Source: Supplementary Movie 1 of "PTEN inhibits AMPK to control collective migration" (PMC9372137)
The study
The authors lower the level of the tumour suppressor PTEN, a lipid and protein phosphatase, in primary rat astrocytes (glial cells from E17 embryos) and test what this does to the way the cells migrate as a group.

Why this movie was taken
It is part of the basic scratch-wound assay. Confluent astrocyte monolayers, transfected with siRNA about 4 days earlier, are scratched with a blunt needle to leave a cell-free wound, then filmed. Two panels side by side: left, siCTL (control siRNA against luciferase); right, siPTEN (siRNA against PTEN; the label does not say which of the two siRNAs was used). Phase-contrast images, 10x objective, no fluorescent marker. In each panel the wound runs horizontally, with a monolayer above and below it. One image every 15 min for 22 h; a clock is printed at the top right. Scale bar (bottom left) 100 µm.

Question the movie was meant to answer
Does lowering PTEN change how astrocytes migrate into the wound, and if so, how?

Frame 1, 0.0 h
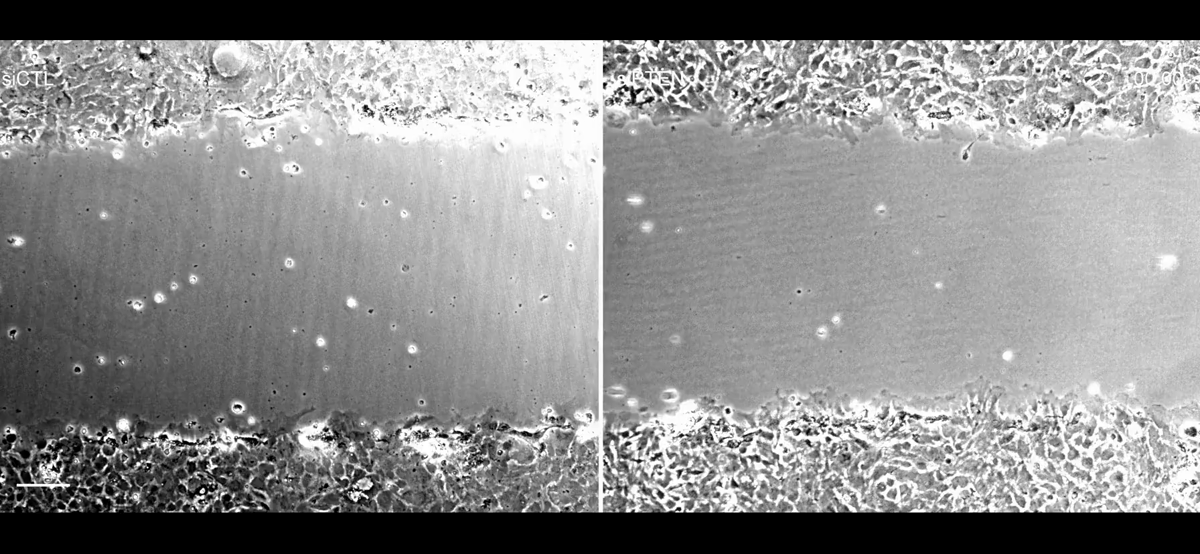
These are two sheets of primary astrocytes, each cut to leave a free edge on bare substrate. In earlier work on this assay, contact with open substrate activates integrins and then Cdc42 at the front. The edge cells polarise, reorient the centrosome and microtubules toward the gap, and extend long protrusions, while N-cadherin junctions hold neighbours together so that the sheet advances as a group. PTEN removes a phosphate from PIP3, opposing PI3K and so limiting Akt and Rac signalling, and it also has protein targets. Lowering it could therefore alter protrusion, speed, polarity or cell-cell cohesion. Phase contrast shows only the resulting behaviour, not PTEN level or signalling.

Both sheets are at the start of the response. The gaps are similarly wide, roughly half a millimetre, and no attached, spread cells are evident inside them. Flat, thin skirts already project a short way beyond the dense cells in both conditions, probably early lamellae or remnants of torn cells. Bright heaps along the control margins are probably cells piled up by the needle, and the rounded bodies in the gaps are probably detached or dying cells. Behind the edges both layers are packed; siPTEN cells look somewhat more elongated and sharply outlined, but uneven illumination makes that comparison unsafe.

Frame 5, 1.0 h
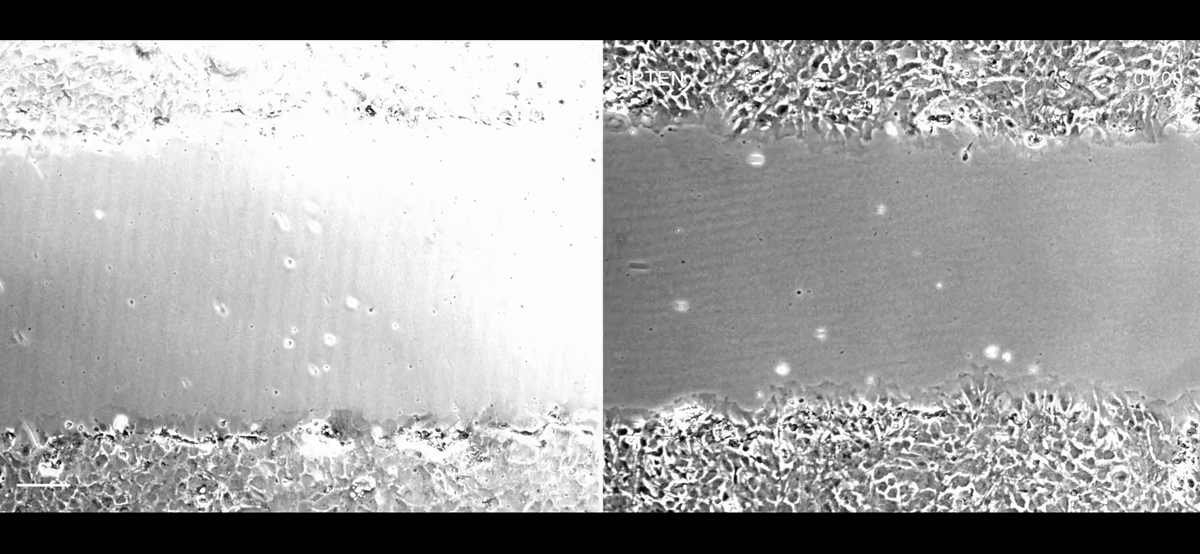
The edge cells have begun to spread onto the free substrate, but neither sheet has moved forward appreciably as a body. This is clearest along the lower siPTEN margin, where the thin skirts gradually widen over the hour into a more continuous, scalloped fringe, some 20 to 30 µm farther out in places, while the dense cells behind hardly shift. Growth of the fringe favours living lamellae over torn remnants there, probably driven by Rac- and Arp2/3-dependent actin assembly.

The control lower edge shows similar skirts with less obvious extension. A sudden brightening washes out its upper margin at 1 h, so an earlier start in siPTEN cells cannot be claimed. A thin process at that margin appears only in this last frame and could be a protrusion or debris.

Most rounded bodies in both gaps change position between frames, so they are detached and drifting; the few that stay put have not spread. Any closure will have to come from the sheets.

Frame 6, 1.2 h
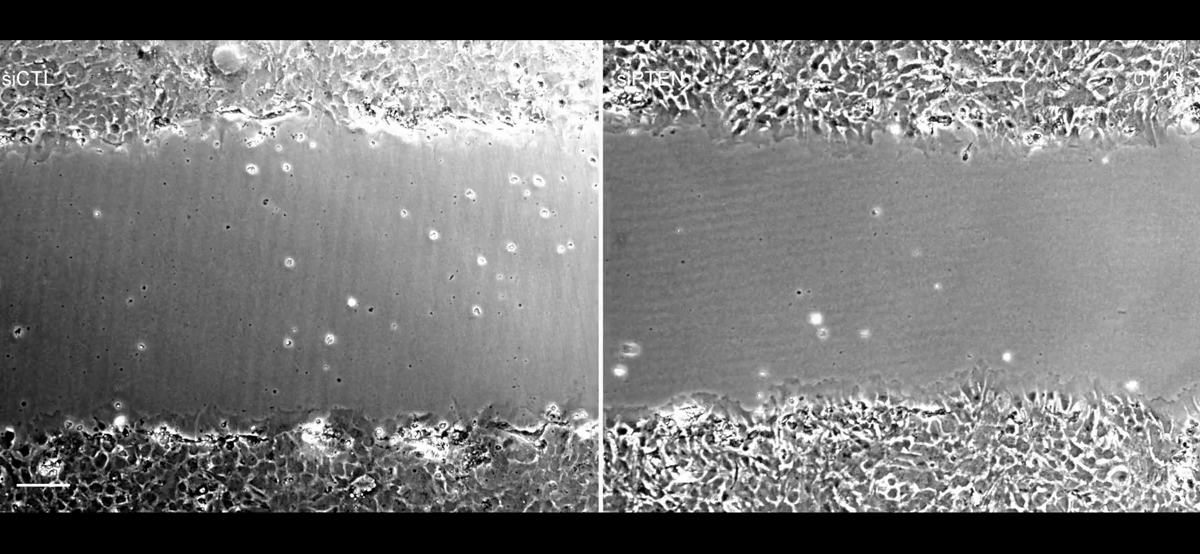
Little has changed biologically in these 15 minutes: both sheets are still in the spreading phase, with edge cells holding thin lamellae over the free substrate while the packed cells behind them stay in place. Along the lower siPTEN margin the scalloped fringe persists without a clear further gain, as expected if the lamellae extend slowly and are stabilised by new integrin adhesions, though phase contrast cannot show those adhesions.

The upper control margin is readable again now that the overexposure has gone, and its cells also bear thin, flat skirts. Control cells may therefore be spreading too, but a gain since 1 h cannot be measured there. The thin process noted at that margin is no longer visible, so it was more likely debris than a stable protrusion.

Several rounded bodies in the control gap keep their positions yet remain round, suggesting they have settled without spreading. The apparent increase in their number partly reflects the recovered contrast and focus, so it is not evidence of new cell shedding.

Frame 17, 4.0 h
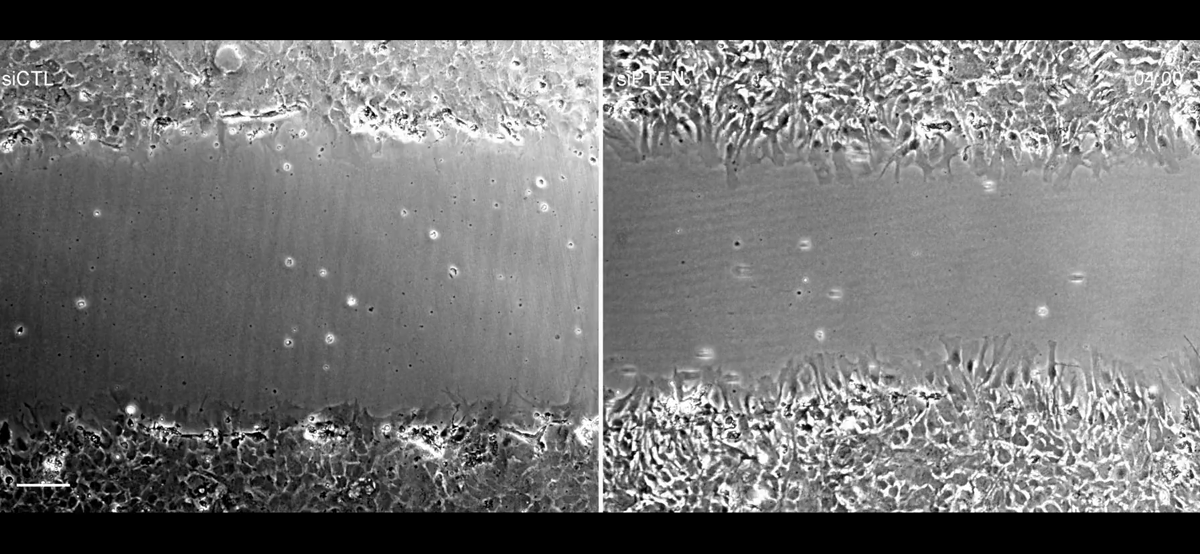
The two sheets now differ. siPTEN edge cells have moved from broad spreading to polarised protrusion, while control cells have only started. Along both siPTEN margins the scalloped fringe breaks up from about 2 h into fingers and tapered cell bodies pointing into the gap. Their tips gain roughly 40 to 60 µm on each side by 4 h, and some cells just behind the edge stretch along the same axis. Cell bodies have begun to follow, but none has left the sheet.

Control cells extend thin lamellae and a few short protrusions, perhaps 10 to 25 µm farther, while the dense, heaped cells behind them hardly move. Needle-piled cells may hinder that edge, so one field cannot assign the whole difference to PTEN.

Extra PIP3 could strengthen Rac-driven protrusion, but looser neighbour coupling or weaker restraint from the cells behind could also free these cells to elongate. Phase contrast cannot separate these.

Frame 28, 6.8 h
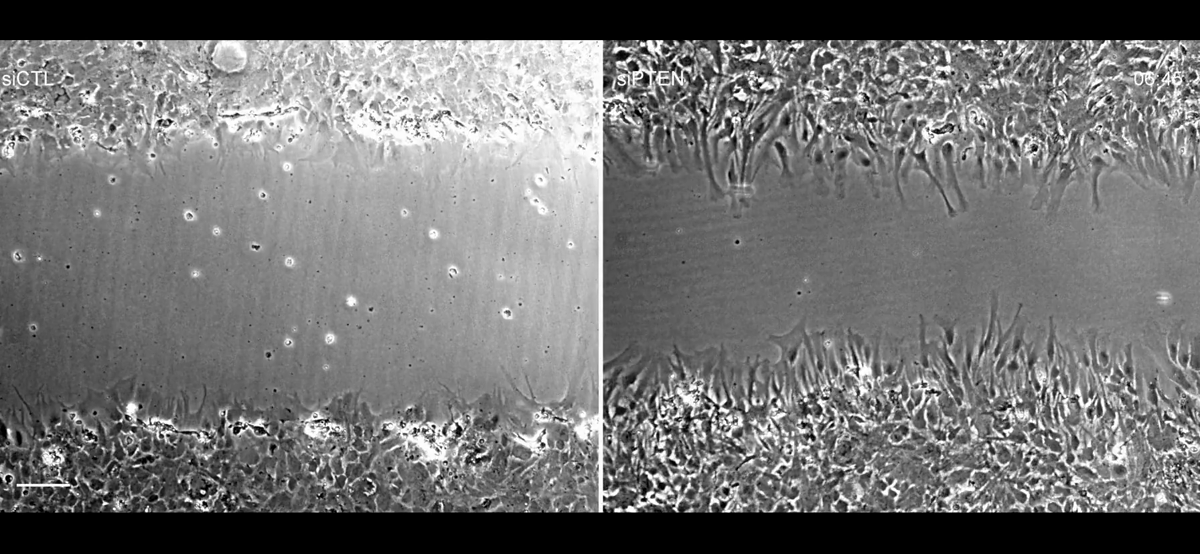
The siPTEN cells have passed from reaching into the gap to moving into it. Their foremost tips advance about 45 to 80 µm on each side, fairly steadily, and along the upper margin dark, elongated bodies now lie beyond the former dense edge. This probably reflects sustained front protrusion and adhesion coupled to actomyosin contraction that pulls the body forward. Clear slits open between neighbouring leaders, suggesting reduced lateral contact, but most rears still reach the sheet and none has clearly escaped. Individual junctions cannot be resolved.

Edge cells also divide here. At the lower siPTEN margin one contracts, rounds up at about 5.2 h and becomes two stacked dark bodies by 5.8 h; a neighbour does the same by 6.2 h. The front daughter of the first pair respreads into a lamella facing the gap by 6.8 h, so mitosis interrupts its advance only briefly.

Control cells extend lamellae and thin, often curved processes perhaps 20 to 35 µm farther. The lower heaps have been carried only about 15 µm forward since scratching, so that sheet moves as a body, but slowly. The heaps remain a possible hindrance.

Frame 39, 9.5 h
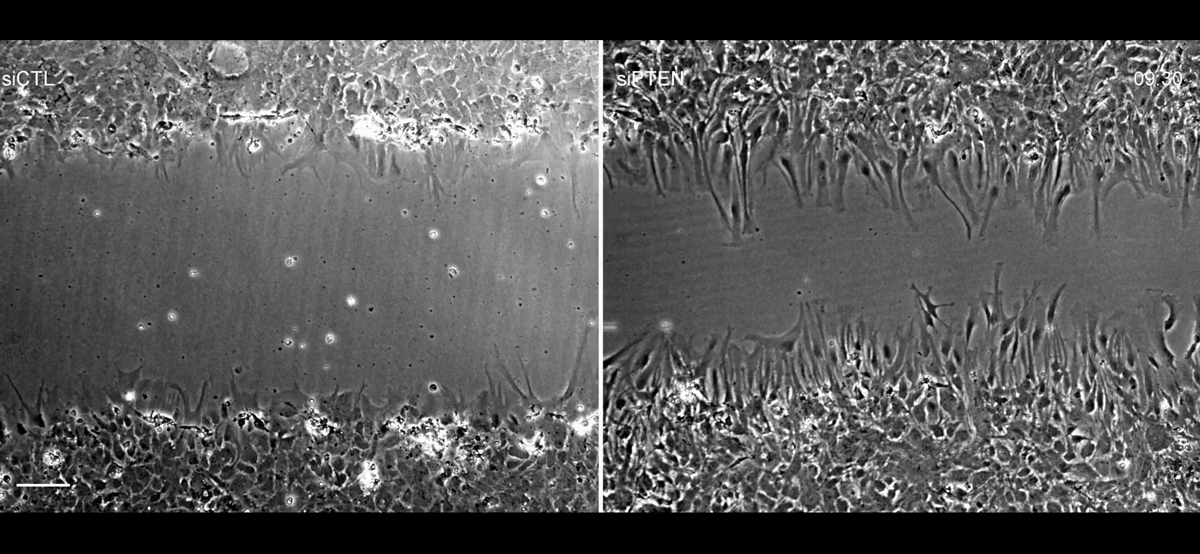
The siPTEN front keeps advancing by about 50 to 60 µm on each side, roughly 20 µm/h. On the lower margin, a leader still elongated along the migration axis at 8.2 h grows a side branch from 8.5 h and is star-shaped at 9.5 h, ahead of most neighbours. It is not alone: a second slim, dark cell lies against its rear, so the two advance in tandem. They may be the daughters of the division seen there earlier, though the lineage is hard to follow. Protruding in several directions while a follower touches its rear suggests that one contact need not confine protrusion to a single front; in earlier work N-cadherin contacts help orient astrocytes. Stress or a lagging rear could also cause branching. A second dark, curved cell farther along that margin looks poorly connected. Most others remain aligned, with bodies following their tips.

Another lower siPTEN cell, behind the edge, contracts at 7 h and is two dark bodies by 7.2 h, probably a further division.

Control cells mainly lengthen a few processes, by up to 20 to 40 µm, while others reshape without net gain and most bodies stay near the edge. Weaker cohesion in siPTEN cells is possible, but faster leaders could also outrun their neighbours.

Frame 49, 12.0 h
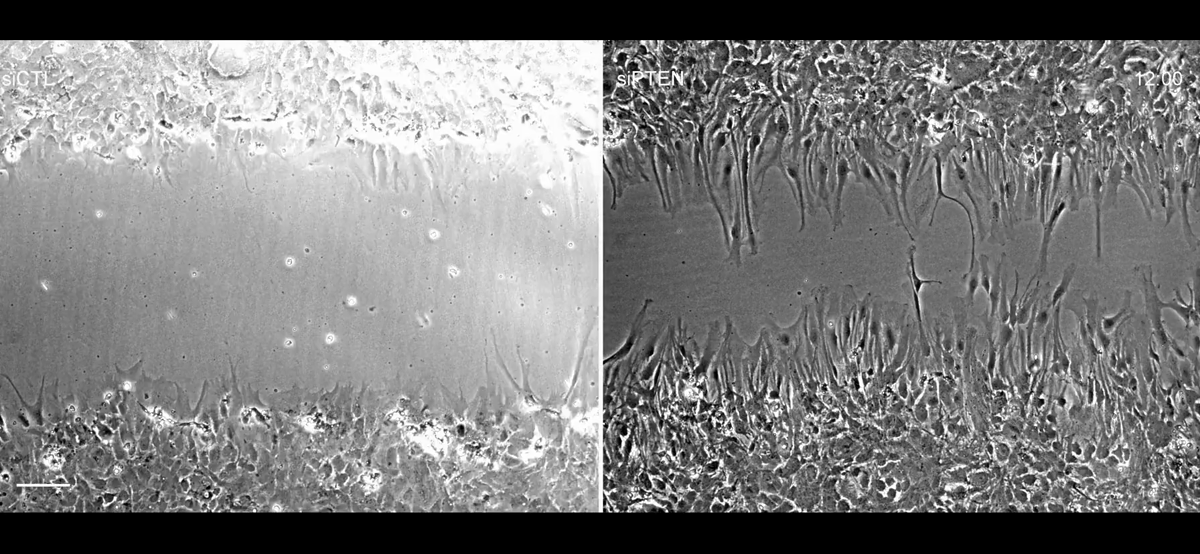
The siPTEN fronts begin to meet. A very long, curved leader from the upper margin reaches protrusions of the lower sheet by about 11.5 to 12 h, and a second upper tip comes close to the star-shaped cell. Whether these cells stop or form N-cadherin contacts is not yet visible. Advance is now uneven: the fastest leaders gain 60 to 75 µm, others about 30 µm. The curved leader's dark body stays close to its own sheet while its tip runs on by nearly 70 µm, so the arc is an extending front process whose body lags far behind. Microtubule-supported protrusion can probably outpace the traction that pulls the nucleus forward.

The star-shaped cell and the slim cell behind it remain together. From about 10.8 h the slim cell slides forward along its side, and by 12 h the pair forms one long outline along the migration axis, with the star-shaped cell's side branch still present. A thin process trails toward the lower sheet. The pair stays oriented toward the gap, but whether the star-shaped cell itself realigns cannot be told.

Control cells lengthen a few processes, mostly by 10 to 25 µm and by perhaps 50 µm at the lower edge, but most bodies remain near the margins.

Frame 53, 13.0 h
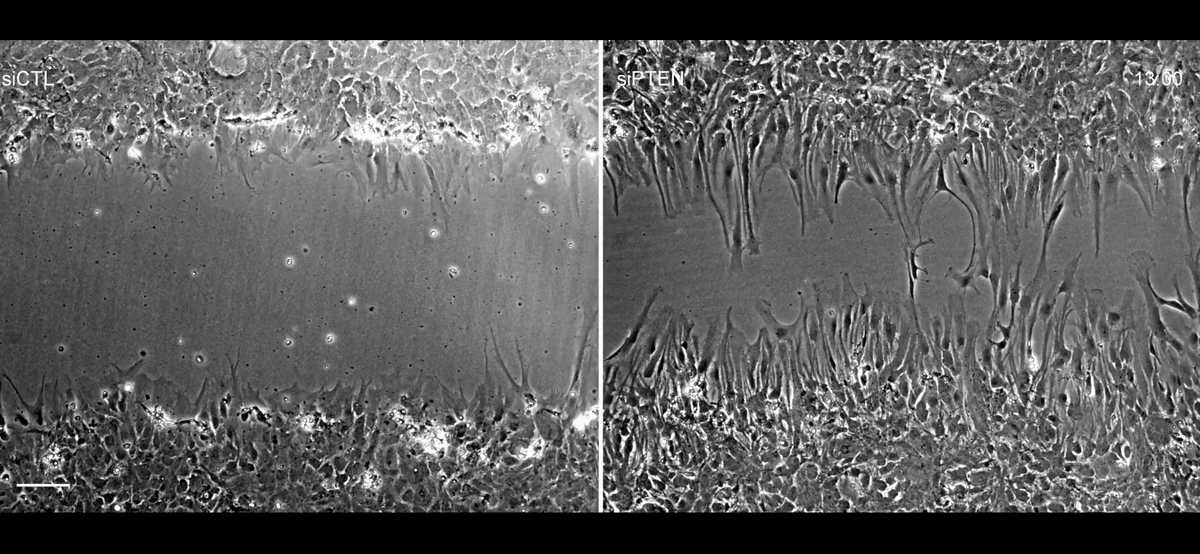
The first siPTEN cells to meet their opposites seem to switch from advancing to reshaping. The curved leader gains little ground after reaching the lower sheet, and its body still lies near its own margin. The lower-sheet cell beneath its tip turns a broad lamella sideways and grows short branches by 13 h. The star-shaped cell bends and spreads sideways at its front, where an upper leader's tip touches or nearly touches it, while its slim neighbour still lies along its flank. This fits contact inhibition of locomotion, in which contact locally suppresses Rac-driven protrusion, but the lagging body could also hold the curved leader's tip. Stable N-cadherin contacts cannot be inferred.

Elsewhere several lower siPTEN cells gain about 10 to 25 µm, whereas some long upper leaders barely advance even with free substrate ahead, so collision cannot explain every pause. One lower cell contracts at 12.5 h, rounds at 12.8 h and is two dark, branched bodies at 13 h, which is a division within the advancing front.

Control processes stay nearly in place. In the lower control sheet one dark cell becomes two short spindles at about 12.2 h, possibly a division; controls may therefore divide too.

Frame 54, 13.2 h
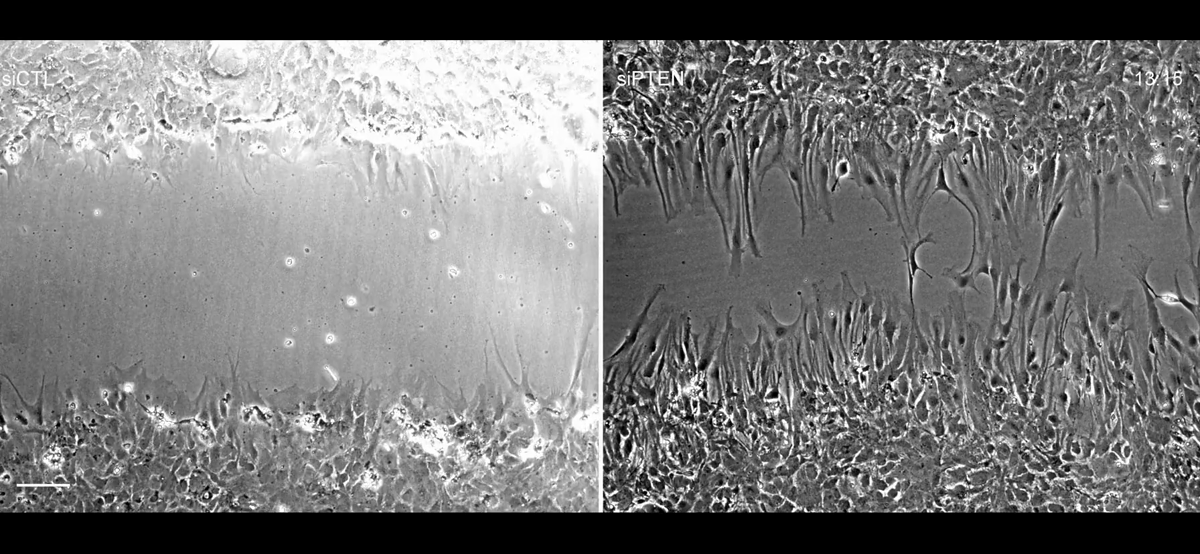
Over these 15 minutes neither sheet advances measurably; the main event is that two siPTEN cells round up. At the upper margin, an edge cell already condensed and tapered at 13 h becomes a bright, refractile body with a dark centre and a short tail still pointing into the gap. At the far end of the gap, the dark, branched cell swells into a refractile spindle held between two thin processes. Because the resident cells change shape themselves, mitotic rounding is more likely than a floating cell settling on top. In mitosis, cortical tension rises and focal adhesions are dismantled, leaving retraction fibres like these tails [PMC9106588]. Interphase cells that lose adhesion can round in a similar way [PMC10165398], so two respreading daughters would be needed to confirm division.

The curved leader and the bent, formerly star-shaped cell keep their shapes, consistent with a stall at contact but too brief to test it. Control processes hold their length; the brightening of that sheet is overexposure, not a change in its cells.

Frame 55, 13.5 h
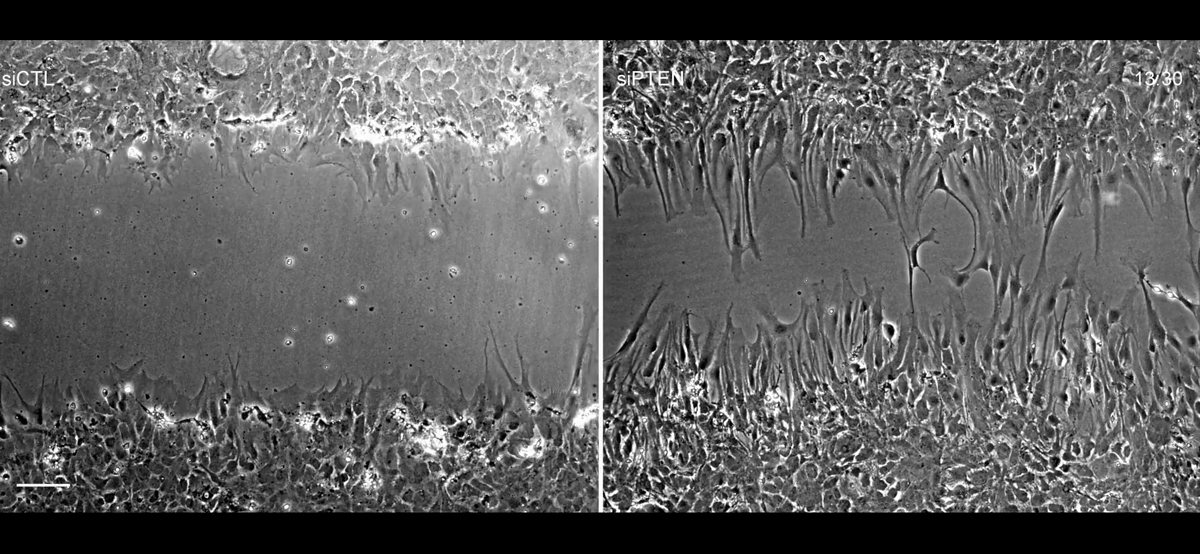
Two siPTEN cells appear to complete mitosis in these 15 minutes. The refractile body at the upper margin is replaced by two dark, compact bodies one beside the other, as expected of daughters starting to flatten after cytokinesis. At the far end, the refractile spindle becomes two bright lobes in line, still joined by thin processes. At the lower siPTEN margin a third cell rounds up, bright with a dark centre, where an ordinary edge cell lay before. Rounding takes only one or two frames, so division costs each cell little migration time.

Neither sheet advances measurably, and the stalled contacts persist. The curved leader still spans from its body near the upper sheet to the lower cell beneath its tip, and the bent cell stays spread sideways where it meets its opposite. This is compatible with contact-suppressed protrusion or with tension from the lagging body, and does not separate them.

Control processes keep their length and their bodies remain near the edge; the clearer upper lamellae reflect recovered exposure, not new spreading.

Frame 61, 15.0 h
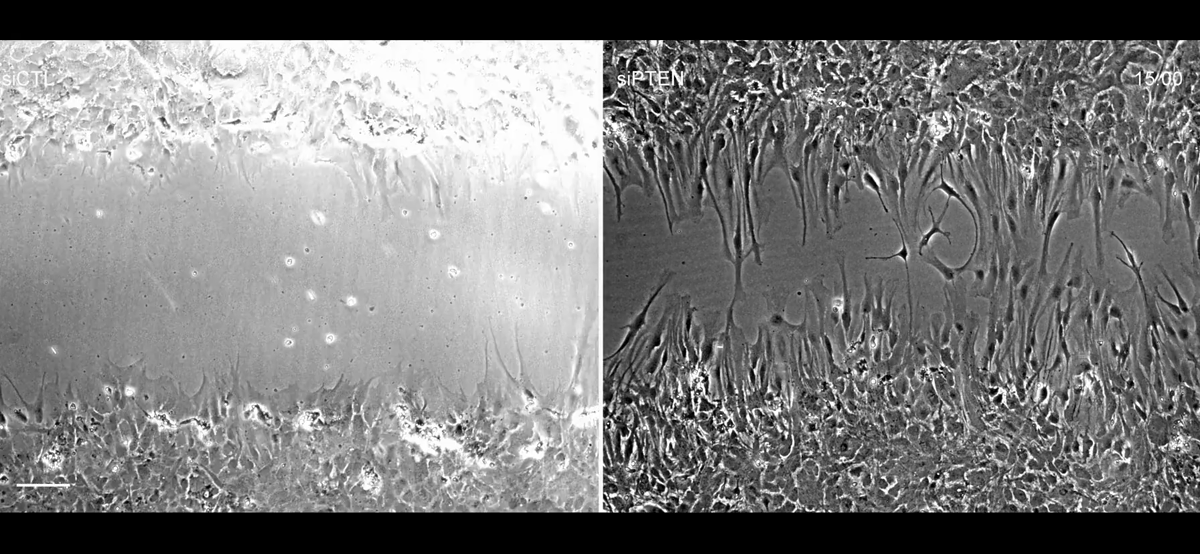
The meeting siPTEN cells are now repolarising away from each other rather than staying joined. The bent cell and the slim cell beside it, which had travelled together, are clearly two dark bodies by about 14 h, and at 15 h they are two branched cells with a gap opening between them. One keeps a thin process toward the lower sheet and extends sideways; the other lies inside the curved leader's arc. Separation followed by new protrusion elsewhere fits contact inhibition and argues against a firm N-cadherin bond there.

The divisions also resolve. At the lower margin the rounded cell stretches into two lobes at 13.8 h, then gives way to flat, dark bodies. At the far end the two lobes part into separate cells by 13.8 h, and one daughter pushes a branched tip some 60 to 70 µm toward the upper sheet by 15 h. New daughters thus resume directed migration within about an hour. Farther toward the near end, a long upper leader and a lower protrusion link across the gap by about 14.5 h.

Control processes hold their length and their bodies remain near the edge.

